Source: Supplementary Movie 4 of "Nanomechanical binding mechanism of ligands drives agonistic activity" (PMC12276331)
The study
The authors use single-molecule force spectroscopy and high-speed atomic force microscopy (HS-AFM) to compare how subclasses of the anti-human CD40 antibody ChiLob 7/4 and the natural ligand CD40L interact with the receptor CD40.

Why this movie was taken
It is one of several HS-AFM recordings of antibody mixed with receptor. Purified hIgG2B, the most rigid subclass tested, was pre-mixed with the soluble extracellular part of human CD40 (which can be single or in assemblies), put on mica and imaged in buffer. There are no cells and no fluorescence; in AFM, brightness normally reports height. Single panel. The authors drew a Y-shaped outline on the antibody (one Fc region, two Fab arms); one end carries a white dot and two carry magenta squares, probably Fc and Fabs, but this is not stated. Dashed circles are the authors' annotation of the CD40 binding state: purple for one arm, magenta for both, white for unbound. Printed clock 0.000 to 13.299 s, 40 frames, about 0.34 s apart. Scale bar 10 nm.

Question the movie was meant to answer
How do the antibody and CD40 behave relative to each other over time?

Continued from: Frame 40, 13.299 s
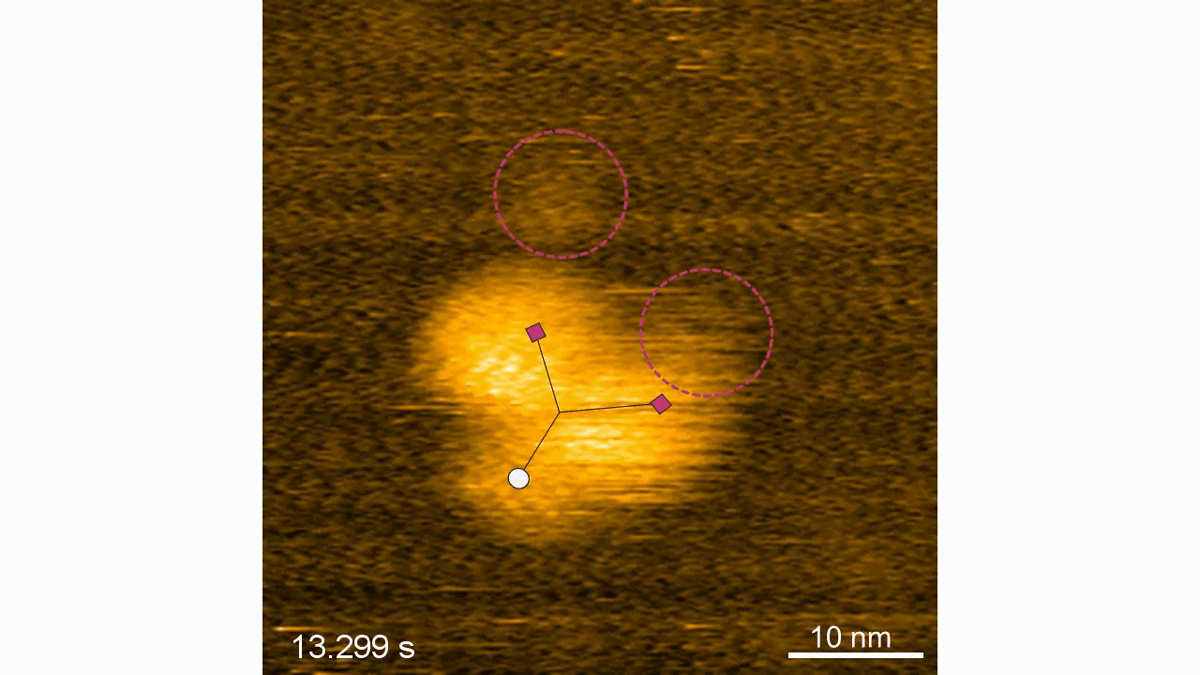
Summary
CD40 signals in cells when its ectodomains cluster, and an antibody can bring receptors together through its two Fabs. Here one hIgG2B antibody stays at nearly the same spot on mica for 13.3 s, splayed into three lobes. Its apparent slides, including the 5.5 nm shift at 5.456 s, are scan drift, because faint texture on the bare mica moves with it. Its real movements are two pivots of about 20°, at 0.682 and 11.253 s, and flexing of its lobes by 1–3 nm. The authors score both Fabs as bound until the second, more restless Fab releases CD40 at 5.115 s and the first by 7.843 s. They score recapture by the first Fab at 8.866 s and the second by 9.889 s. The first then briefly loses and regains CD40 between 10.571 and 11.935 s, and both end scored as bound. Throughout, a faint low patch, the first candidate CD40, lies beyond the first Fab across a dim gap, fixed on the mica to within about half a nanometre in most frames. Low material beside the second Fab is streaky early, weak while it is scored empty, and returns from 9.889 s to the end.

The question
The movie answers this partly. The first Fab moves relative to an immobile patch: it draws back by about 3 nm at 7.502–7.843 s and 11.253 s, when the authors score release, and reaches out again when they score rebinding. That fits an arm letting go of and recapturing a surface-held CD40. But the arm is equally close at 8.184 s while scored unbound, smaller retreats at 4.092 and 5.456 s are scored bound, and in a companion hIgG2B recording a patch of similar height and width lies about 21 nm from the antibody, unclaimed. For the second Fab, the adjoining low material is about twice as high after 9.889 s as in the scored-empty period, which agrees with recapture. It appears just after the antibody itself rearranged, so it may be part of the antibody. The binding sequence still rests largely on the authors' scoring, and one molecule cannot give reliable rates.

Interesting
First, the second Fab frays far more than the first, even when scored empty (5.456 s). Its mica contacts may be weaker, or its CD40 more mobile. The cause is uncertain because this arm lies nearly along the scan lines. Rotating the scan direction and imaging antibody alone would test this.

Second, the first Fab is scored as recapturing CD40 about 1 s after release, with the patch never leaving its spot. Mica may confine the receptor and favor rebinding, as a membrane might. Confidence is high that the patch is immobile, low that it is bound. Labeled CD40, a competing Fab and varied receptor concentration could separate rebinding from no binding at all.

Third, the broad splay survives changes in scored occupancy, but the presumed Fc draws in by about 2 nm and loses about a fifth of its height at 9.548 s, staying low for most of the remaining movie. This comes one frame before the second Fab is scored as bound again. The Fc end may have settled differently on mica, letting that Fab meet a receptor, or the two may be unrelated. Confidence is moderate for the rearrangement, low for the link. Measuring lobe angles and heights without the drawn Y, across many hIgG2B and flexible-subclass molecules with and without CD40, would test it.

